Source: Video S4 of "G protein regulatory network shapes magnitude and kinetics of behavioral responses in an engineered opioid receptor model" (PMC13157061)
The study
The authors use C. elegans that express the mammalian mu-opioid receptor throughout the nervous system (tgMOR). They expose these worms to opioids such as fentanyl in liquid, record swimming, and use mutants to test how G proteins and their RGS regulators affect the behaviour.

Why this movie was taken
It compares tgMOR animals (left well) with tgMOR; goa-1(bgg216) mutants (right well) in the drug. goa-1 encodes the worm Gαo protein; bgg216 is a CRISPR frameshift (L81fs). Both wells received 80 µM fentanyl; Movie 3 is the vehicle counterpart. Young adults, four per well, are in 40 µl of liquid in adjacent wells of a 96-well plate lid, filmed in colour through a stereoscope or a phone on an adaptor (which one is not stated). No fluorescent marker is shown; the worms appear dark on a pale background. The movie lasts 20 s and was shot 10 min after fentanyl was added; playback is presumably real time. The scale bar is labelled 200 pixel, with no micron value given.

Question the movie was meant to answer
How do tgMOR animals with and without goa-1 move in liquid after fentanyl treatment, and do the two genotypes differ?

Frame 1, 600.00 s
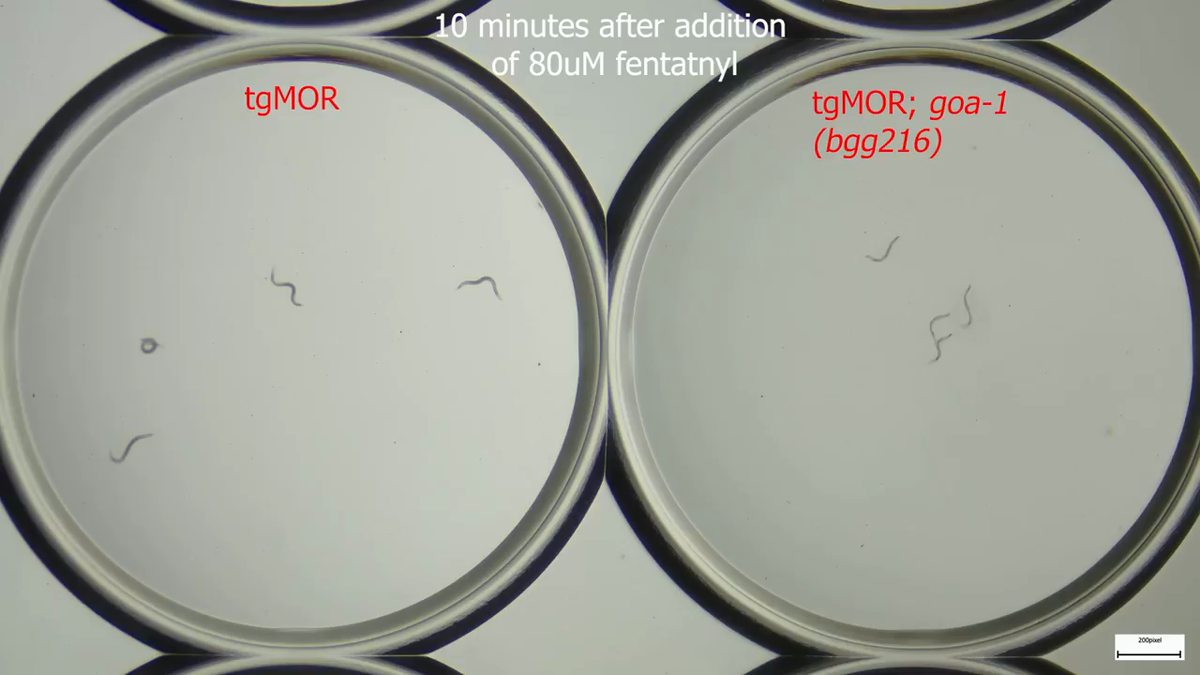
Each worm swims by alternating dorsal and ventral contractions of its body-wall muscles: cholinergic motor neurons excite one side while GABAergic neurons relax the other, producing rapid C-shaped thrashes in liquid. Gαo (GOA-1) normally restrains this circuit. In other work it opposes the Gαq (EGL-30) pathway, which raises diacylglycerol and acetylcholine release, and goa-1 loss makes worms hyperactive (PMC8947233). Mammalian mu-opioid receptors couple to Gi/o proteins, so fentanyl acting on the neuronal transgene should recruit GOA-1, perhaps with help from released Gβγ, and silence motor output. Removing GOA-1 by the bgg216 frameshift tests whether the drug needs that route.

Ten minutes into fentanyl, all four tgMOR animals hold bent bodies, one curled into a tight ring and the others in shallow or sharper S- and arch-like curves. The four goa-1 mutants are also bent; three lie close together, two of them touching or crossing. They are roughly a fifth shorter than tgMOR worms and look paler; the same size difference is present in the paper's vehicle movie, so it probably belongs to the genotype rather than the drug. Curvature shows that muscles are unequally contracted or have set in a pose, but a single posture cannot separate a swimming stroke from paralysis; whether these bends change over the next seconds will.

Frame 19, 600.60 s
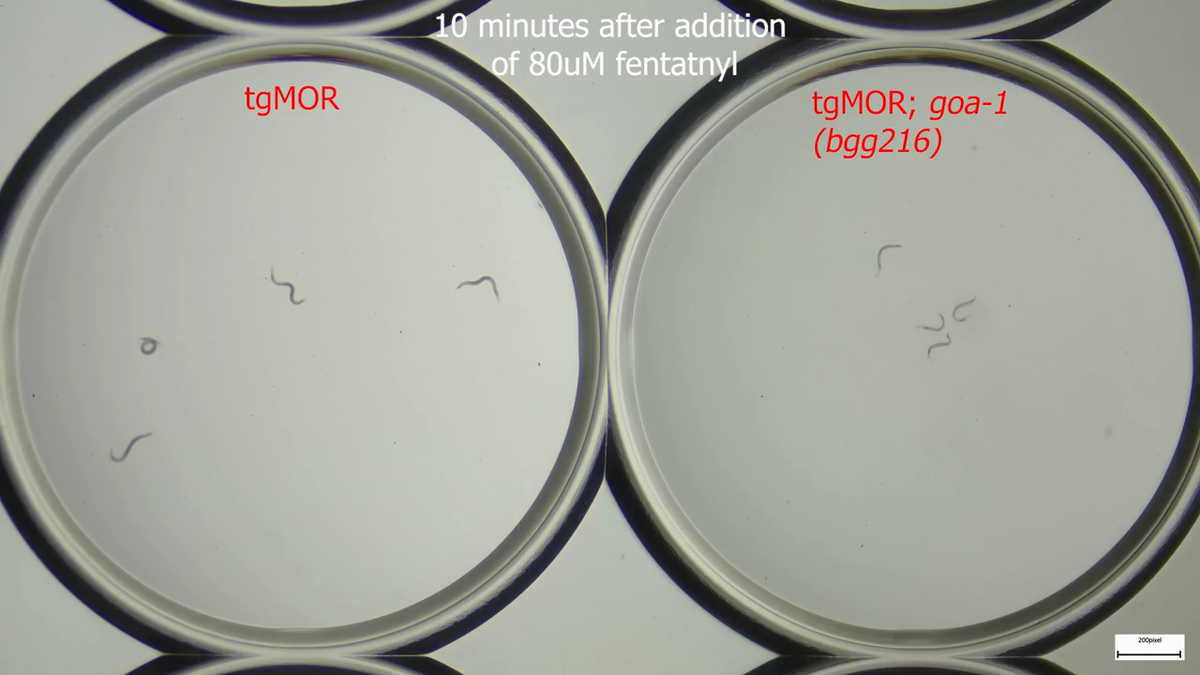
The goa-1 mutants are still swimming in fentanyl, while tgMOR animals largely hold their bends. Within 0.6 s the isolated mutant straightens and then bends toward its other side. Its neighbours also change curvature, one flipping its C-shape, and the touching pair separates. Such reversals need the motor circuit to switch excitation between dorsal and ventral muscle, so that alternation survives the drug here. The tgMOR worms, including the curled one, keep nearly the same shapes and places; the clearest change is in the S-shaped animal, which slowly curls one end. Their earlier bends therefore look like held postures rather than snapshots of strokes.

This fits MOR silencing motor output through GOA-1, probably by reducing transmitter release from motor neurons or drive from upstream neurons. But goa-1 loss also raises baseline excitation, which could offset an inhibition arriving by another route; this well alone cannot separate the two. Over so short an interval, tgMOR worms could also be pausing between bouts.

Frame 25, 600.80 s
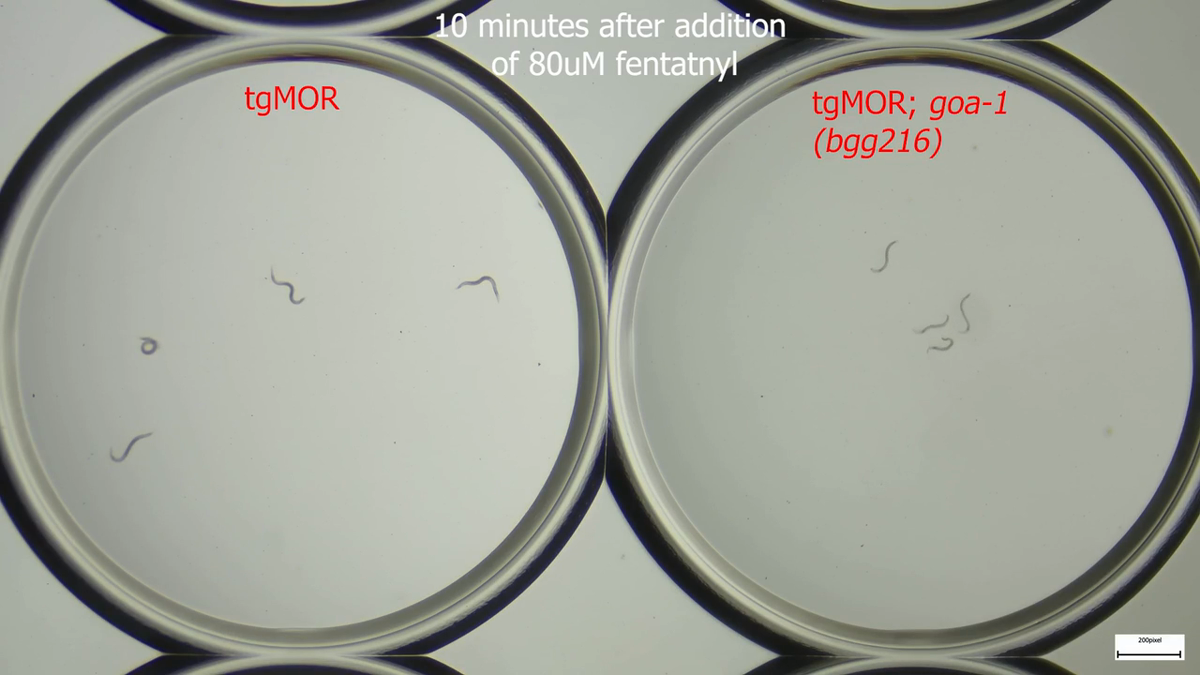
The goa-1 mutants are partway through swimming strokes, and the bend changes in sequence along the body rather than all at once. In 0.2 s the formerly C-shaped animal swings one end outward while the other keeps its old curve, so it passes into an S. The isolated worm also becomes S-shaped as one end curls over and the other straightens. Of the close pair, one opens its U and the other tightens a hook at one end. In other work, stretch-sensitive B-type motor neurons pass each bend to the next segment during forward movement. That coupling, and the muscle it drives, probably still works here, although head and tail cannot be told apart. The animals bend in different ways while specks nearby stay still, so this is active movement, not drift in a current.

The tgMOR worms do not visibly change shape over the same interval, which strengthens the contrast but is too brief to rule out a pause.

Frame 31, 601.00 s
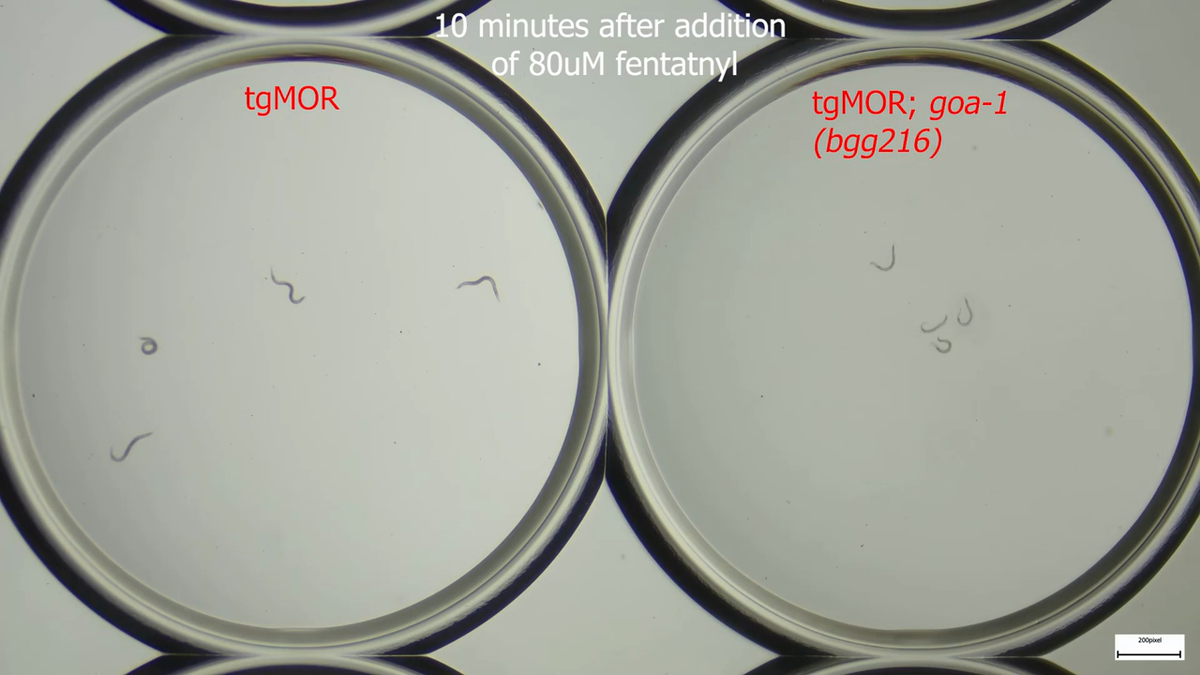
The goa-1 mutants are completing the strokes they had begun: in all four, the S-shaped or hooked posture gives way to one dominant bend. The isolated worm straightens its outer end as the opposite curve deepens, most of the change coming in the first half of the interval. The worm that had swung out of its C now folds into a U toward its other side, while the close pair become a shallow arc and a tight C. Contraction has therefore shifted along one side as the opposing muscle yields, which probably needs both acetylcholine release and GABAergic cross-inhibition. The deep folds match the deeper body bends reported for goa-1 mutants on agar (PMC8947233). Mutants in the paper's vehicle movie also fold into tight bends, so this depth need not be a drug effect.

The tgMOR worms keep their shapes, the ring included. A full second has now passed; freely swimming tgMOR animals in the vehicle movie complete a cycle in about 0.7-0.8 s. This favours silenced alternation, though a quiescent bout could still last longer.

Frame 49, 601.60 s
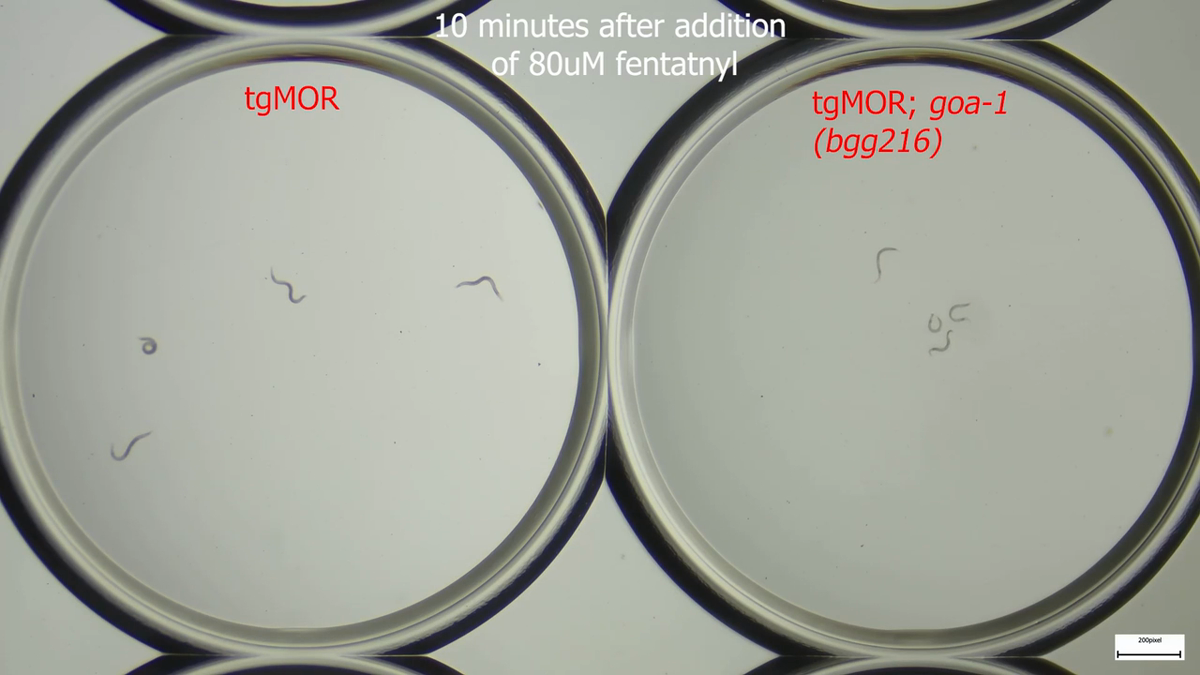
The goa-1 mutants keep alternating in fentanyl, and the isolated animal now gives a rough measure of stroke timing. It unfolds through a nearly straight shape in about 0.2 s, forms the opposite bend by 0.3-0.5 s, then starts to uncurl at one end. A half-stroke of roughly 0.45 s means motor neurons and muscle still switch sides quickly. That corresponds to a cycle near 0.9 s, about the pace of the faster goa-1 mutants in the paper's vehicle movie (roughly 0.9-1.1 s), so the stroke shows no sign of opioid slowing. Of the clustered three, one passes through an S into a C facing the other way, and another opens its tight C into an S.

The third deepens its existing bend into a near ring within 0.3 s and largely holds it. The deep fold probably reflects strong one-sided excitation, in keeping with lost Gαo restraint. Since a mutant can curl as tightly as the ringed tgMOR worm, posture alone is not the drug effect. What tgMOR animals lack is release into the next bend: apart from slight end shifts, all four keep their shapes.

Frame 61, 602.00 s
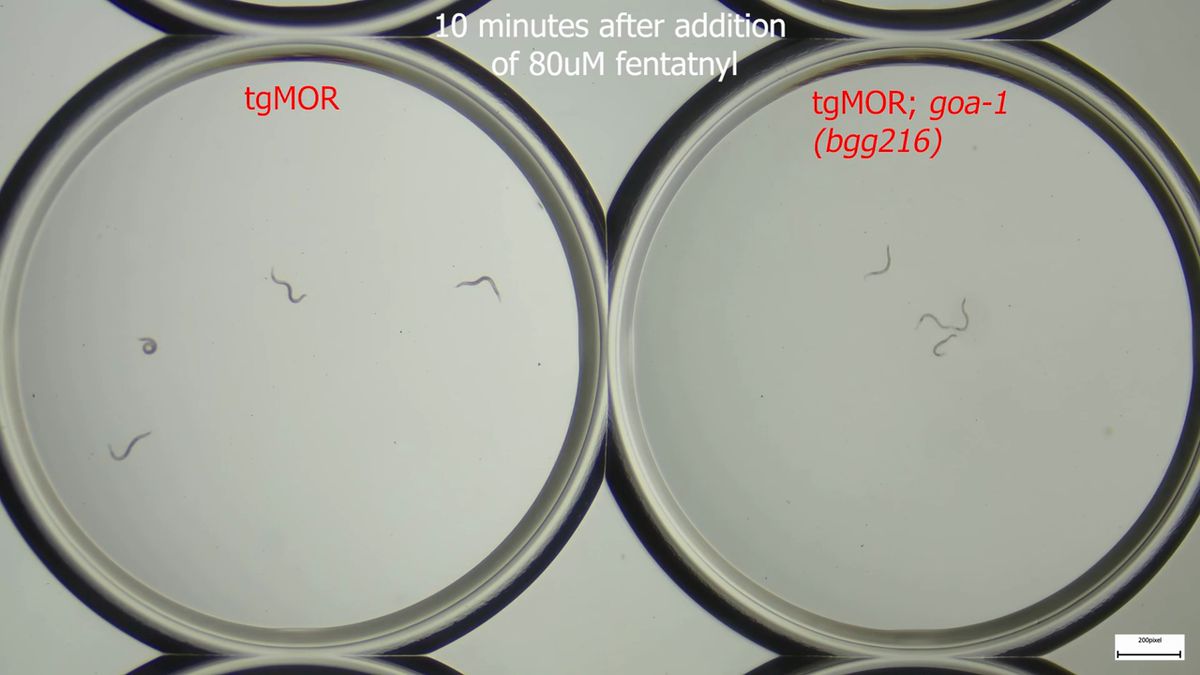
The goa-1 mutants release even their deepest bends, so tight curling in this well can be a phase of the swimming stroke rather than a lock. The near-ringed mutant springs open within about 0.13 s and settles into a shallow wave. This requires contracted muscle on the inner side to relax while the outer side is re-excited, probably as GABAergic and cholinergic drive swap sides. The isolated worm also reverses: its hooked end straightens while the other end folds the opposite way. Its bend is passed along the body as a travelling wave, so neighbouring segments are still coupled. The other two pass from a C into an S and from an S into a hook, though contact within the cluster blurs their outlines.

The tgMOR ring shows no such release, and two of its companions keep their shapes. The animal below the ring slowly begins to open its hooked end, far more slowly than any mutant stroke. One tgMOR animal in the paper's vehicle movie also holds still for about 2 s before swimming, so two seconds is within a normal pause. That none of the four tgMOR worms has stroked in that time favours continued opioid inhibition.

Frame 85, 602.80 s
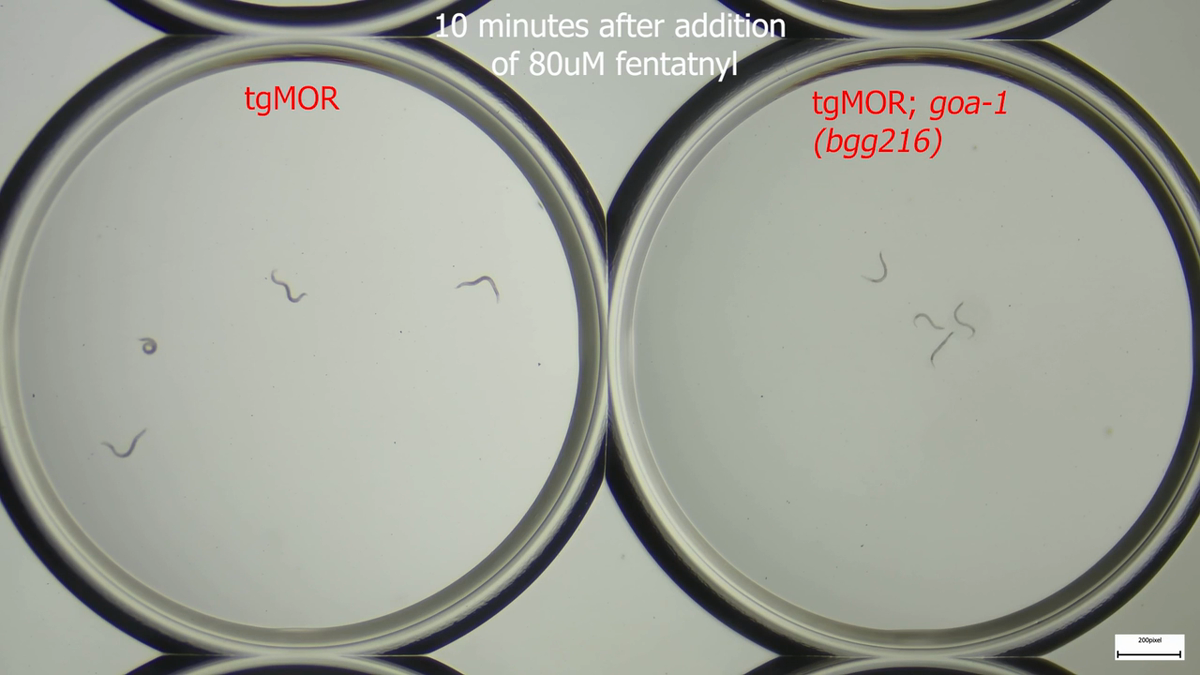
The goa-1 mutants keep a repeating rhythm in fentanyl, and the isolated animal has nearly completed a full cycle. It passes from its bend through nearly straight to the opposite C by about 0.4 s, then through an S back to a similar bend at 0.8 s. Its cycle is close to 0.9 s, or 1.1 Hz, within the range of goa-1 mutants in the paper's vehicle movie. The pace below wild type (about 2 Hz in other work) is therefore better explained by genotype and assay than by residual opioid action. One clustered neighbour follows a similar cycle, losing its arch and re-forming it, while another tightens into a C and then opens into an S.

One tgMOR worm, the animal below the ring, is now clearly moving: its hooked end unbends steadily throughout the interval, turning its S into an open V, while the bend itself shifts toward mid-body. Its motor neurons and muscle can therefore still drive a bend, but slowly; a mutant finishes nearly a whole cycle in the same time. Opioid signalling probably suppresses fast, sustained rhythm more than contractility. The S-shaped worm relaxes one end a little; the other two barely change.

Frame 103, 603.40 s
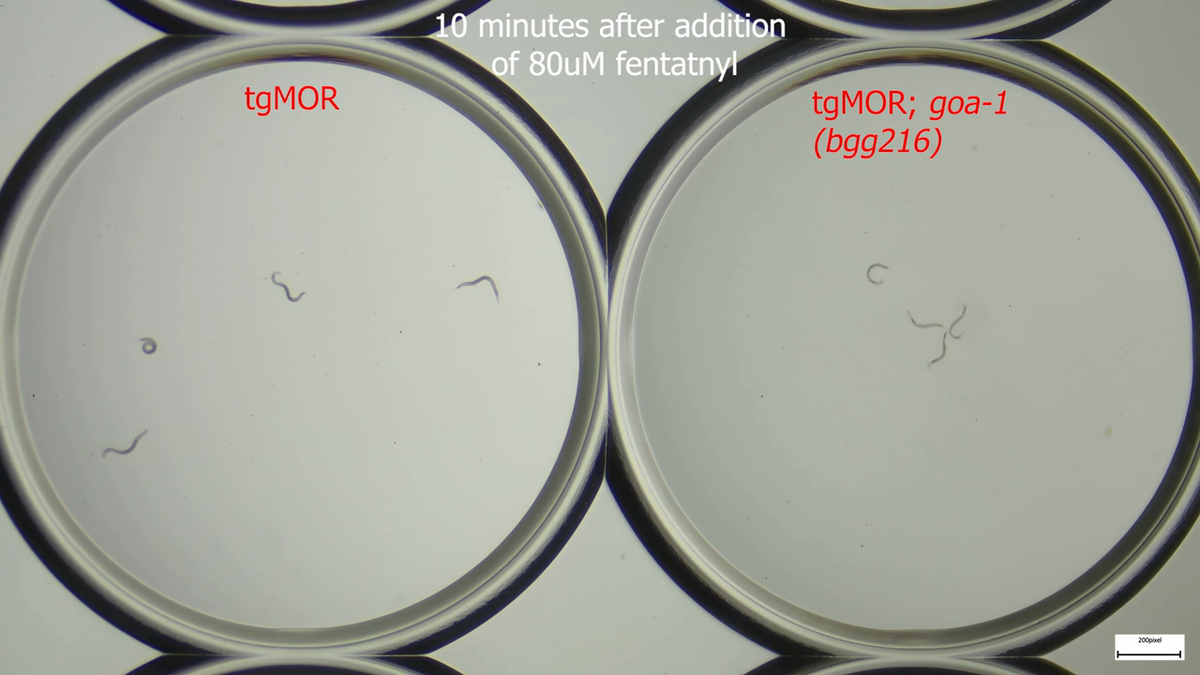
The tgMOR worm below the ring carries one end right over to the opposite side, so its muscles can still alternate, only very slowly. The end that was hooked one way continues past straight and bends the other way by 603.4 s, completing a smooth swing of nearly 190° in about 1.8 s. The earlier bend now sits in mid-body and has not moved on to the far end. Fentanyl signalling probably leaves weak local drive at this end, while the drive or coupling that should carry bends along the whole body is missing. The S-shaped worm also curls one end over by about 40°. The ring and the arched worm barely change.

The goa-1 mutants keep alternating. The isolated animal passes through an S to the opposite C in about 0.4 s, tightens it further, then holds it, so this stroke is lasting longer than its usual 0.45 s. One clustered worm keeps its arch for about 0.3 s and reverses in roughly 0.1 s. Both suggest that stroke timing can vary through how long a bend is held. Its two neighbours also re-bend, but contact between them could prompt or hinder some strokes.

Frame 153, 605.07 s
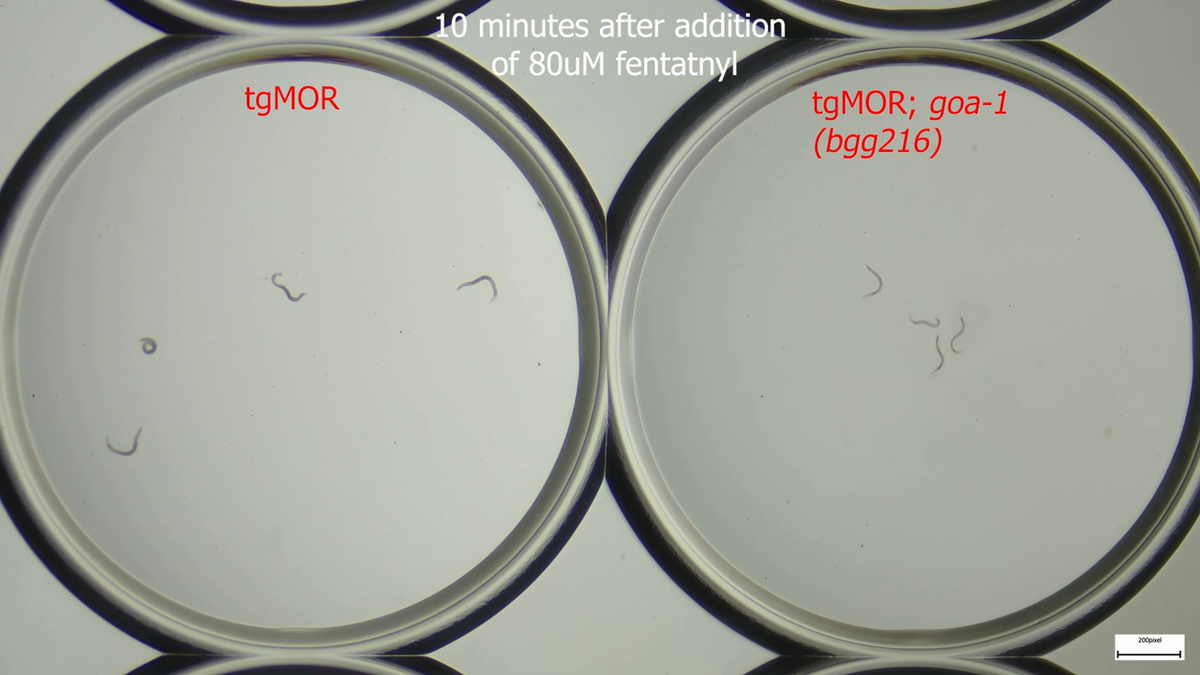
The tgMOR worm below the ring swings its end back again, completing a slow side-to-side bend. Its end stays bent to the second side until about 603.7 s, straightens by about 604.2 s and is curled to its original side by 604.5 s, leaving an open U that then rounds slowly. Together with its earlier swing, this is one alternation lasting about 3 s, confined to one end and mid-body. Its motor circuit can evidently switch sides, but too slowly and too locally to swim. The arched worm starts to hook one end, the ring holds still and the S-shaped worm changes little, so suppression is incomplete and varies between animals.

The goa-1 mutants keep swimming. The isolated worm first finishes a long cycle of about 1.3 s, then returns to cycles near 0.9 s. The outer clustered worm repeats the same sequence of S, C and hook about every 0.85 s. Two animals near 1.15 Hz suggest that their rhythm generators work under fentanyl. Their two neighbours re-bend less regularly, perhaps because of contact. Thrashing also yields travel: the isolated mutant has advanced about 0.7 body length since the movie began, while the cluster stays in place.

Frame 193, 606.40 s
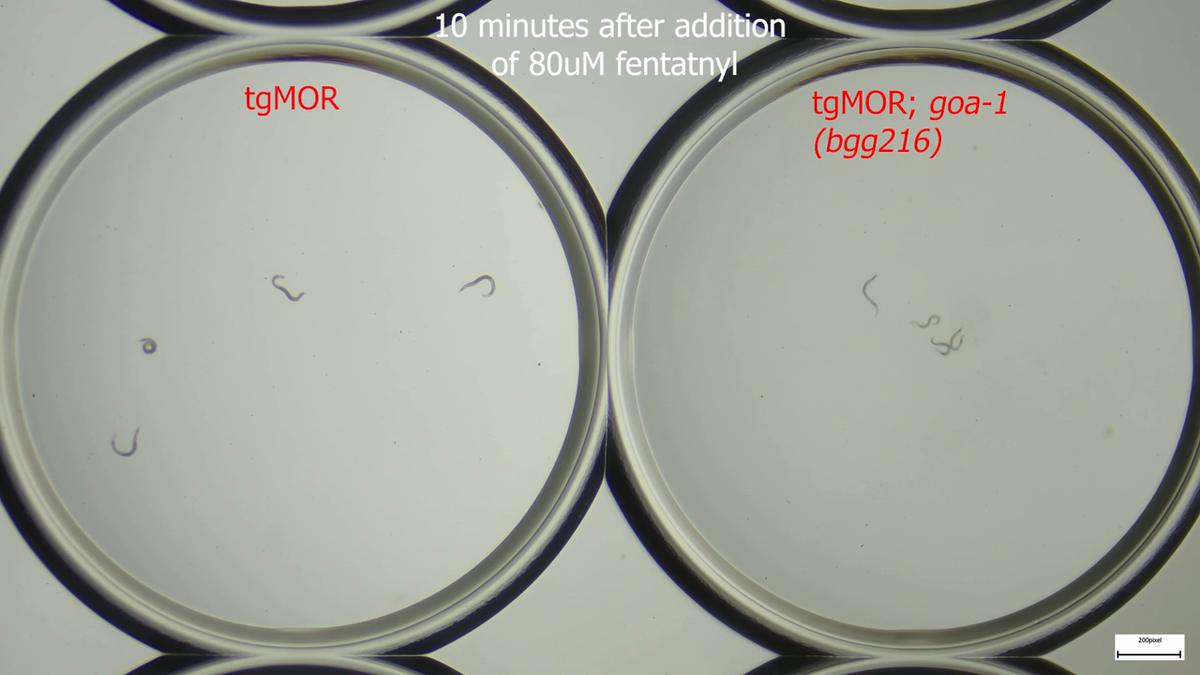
The tgMOR worms keep moving their body ends slowly, now in more than one animal. The U-shaped animal closes its bend until about 606.1 s and then begins to ease, and the arched one curls its hooked end further, by tens of degrees over about 1.3 s. In that time, the isolated goa-1 mutant passes through nearly one and a half cycles. Some muscle in these two tgMOR animals is evidently still shortening, so fentanyl has not simply left them limp. Probably weak motor drive persists at the ends while the fast switching that makes a stroke is absent, although slow relaxation of the opposing muscle could look similar. The S-shaped worm and the ring change little.

The goa-1 mutants keep their rhythm. The isolated worm alternates sides about every 0.45 s, near 1.1 Hz, consistent with its usual pace. One clustered animal curls into a tight loop by 605.7 s and reopens within about 0.25 s. It then overlaps a neighbour, yet both keep re-bending, so contact does not stop the stroke, though it may alter its timing.

